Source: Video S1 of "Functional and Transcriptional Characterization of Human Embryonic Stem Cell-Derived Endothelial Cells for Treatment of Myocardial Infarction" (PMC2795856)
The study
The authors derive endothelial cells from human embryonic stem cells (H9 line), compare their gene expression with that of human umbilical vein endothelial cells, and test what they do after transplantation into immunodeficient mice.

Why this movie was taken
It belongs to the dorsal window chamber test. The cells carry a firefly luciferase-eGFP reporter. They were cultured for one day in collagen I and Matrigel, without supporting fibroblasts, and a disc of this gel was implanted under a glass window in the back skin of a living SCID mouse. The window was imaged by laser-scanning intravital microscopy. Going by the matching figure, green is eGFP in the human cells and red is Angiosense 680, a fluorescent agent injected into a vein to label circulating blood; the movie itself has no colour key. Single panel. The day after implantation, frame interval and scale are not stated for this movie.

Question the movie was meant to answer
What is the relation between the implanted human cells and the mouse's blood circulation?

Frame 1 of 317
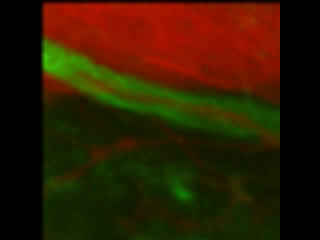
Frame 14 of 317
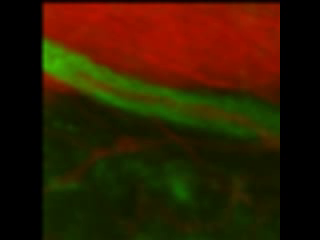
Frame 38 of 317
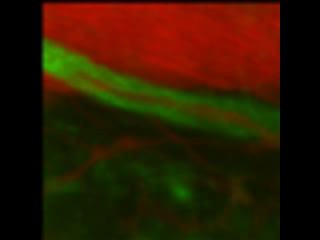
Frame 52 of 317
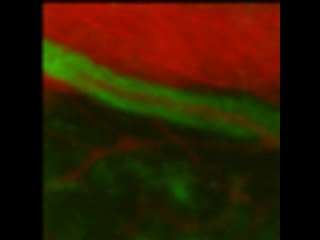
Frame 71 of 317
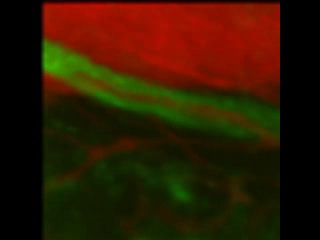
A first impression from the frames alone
The eGFP walls are thick for endothelium and the pair resembles a muscular arteriole beside a venule. Seen: two eGFP bands, each looking about as wide as the core, run parallel to a much wider Angiosense region and do not change calibre. Established: endothelium is a thin layer, and skin arterioles commonly run beside larger venules and have thicker walls. Inference: the signal may come from human cells wrapped around a host arteriole in a mural position, from several layers of human cells around a lumen, or from autofluorescence of a host vessel wall. Blur could also thicken thin walls. If it is not an endothelial lining, Angiosense between the walls would not show that a human tube is perfused.

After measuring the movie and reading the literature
Thick green band around a narrow blood channel
In the one vessel shown, the green structure said to be built by human cells is a thick band that looks hollow only where a narrow blood channel runs inside it, and the movie cannot show whether the human cells line that channel, merely surround it, or are not the source of the green at all.

The tests that would settle this are missing: a z-stack, an emission spectrum, a cell-free window, and sections of the site stained for human CD31, mouse CD31 and smooth-muscle actin. The one test I could attempt for the arteriole-venule idea, opposed flow, failed in 6 of 6 paths, including the broad vessel. The evidence is one band in one field.

The thickness that the first reader saw is in the pixels. At 10 of 10 positions the two green walls, 11-16 px wide, match or exceed the red core, 9-12.5 px. By landmarks shared with Fig. 5B a pixel is about 0.48 um, so walls are roughly 5-7 um and the core about 5 um. Geometry is steady, but the file holds only 66 distinct images. True thickness is unresolved: in a thin optical section a 1 um wall would need about twice the blur of the narrowest capillaries, whereas in a projection a 1 um wall fits as well as a thick one.

The band is not hollow throughout. Of 45 positions, all 36 with a central green dip have red inside, and all 6 without a red peak inside have no dip; 3 have red but no dip, rising to 7 under a stricter threshold. In the movie the core moves off-axis at the right but stays within the green outline. The published panels display it leaving where the lower wall ends and joining the red network, while green continues. Ends that look solid could be solid cord, or a tube wall grazed by the focal plane; the brightest green is at the left end.

This leaves a human cord with a lumen joined to host vessels (about 37%), human cells outside a host capillary (30%), autofluorescent host tissue (17%), and an arteriole (10%). Four of four sampled capillaries lack a green rim, so general vessel-wall fluorescence is unlikely, but an arteriole-specific signal is not excluded. None of these measurements show which cells touch blood.

The paper displays the structure without comment that I found and calls such structures conduits of hESC-EC origin; its human CD31 staining is of Matrigel plugs. The nearest opened paper, PMC2244708, already places human ES-derived mural cells in host vessel walls. A sleeve of sorted endothelial cells would be a new case of that kind, but is not shown. The value is a caution: red between green walls in one plane does not prove a human-lined lumen.

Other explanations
(2) Autofluorescent host muscle fibre, nerve or collagen with a capillary alongside (about 17%). For: straight, smooth, no cell-free window found in the text. Against: green is about 3-7 times local background and the implant is GFP+. Not excluded.
(3) Muscular arteriole beside venule, green its wall or cells upon it (about 10%). For: thick parallel walls by a much wider vessel; the arteriole could leave the focal plane at both ends. Against: in the figure the red joins the capillary network sideways while green continues; core only about 5 um. The flow-direction test failed in every vessel, broad one included (best lag 0 in 6 of 6 paths), so it neither supports nor refutes.
(4) Thin endothelium thickened by blur or projection (about 3% as a complete account beyond 1b). Width allows it for a projection.
(5) Blood absorbing or displacing green over a solid band (about 3% alone). For: 36 of 36 dips coincide with red. Against: 3 to 7 positions have red without dip; dip and core offsets from the midline correlate only at r = 0.35 (n = 33).

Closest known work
Nearest opened: PMC2244708. Human ES-derived endothelial and mural cells in mouse ischaemic limb; human SM1+/aSMA+ cells lay in host vessel walls, human CD31+ cells formed capillaries. Same: human ES vascular cells in mural and luminal positions. Differs: mural cells transplanted on purpose; sections. Left as new, if 1a holds: sorted endothelial cells without support cells in a sleeve around a live perfused channel; not shown here.
PMC7072851 (opened): mouse embryonic endothelial progenitors elongate and cluster in the perivascular niche of tumour vessels in the dorsal skin-fold chamber. Differs: mouse cells, intra-arterial, tumour.
PMC6321572 (opened): rapid donor-host connection; connection points covered by perivascular cells; cites Cheng et al. 2011, 'wrapping-and-tapping anastomosis'. I could not open that paper: a lead only.
PMC8517006 (opened): skinfold-chamber endothelial/pericyte imaging; searched passages give nothing on green vessel walls.

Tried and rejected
Flow direction by line-shift correlation: peak at zero lag in 6 of 6 paths, including vessels that must flow; uninformative. Wall-thickness fits: thin-with-more-blur and thick-with-less-blur are degenerate for a projection; some section fits stuck at start values. Dip versus red position: r = 0.35, weak. 'Red exits the band within the movie': not upheld, red stays inside the green outline. Bleed-through and drift disfavoured. Green fades early (mean 28 to about 23) with geometry unchanged. Eight literature searches gave no exact precedent, nor did two more.

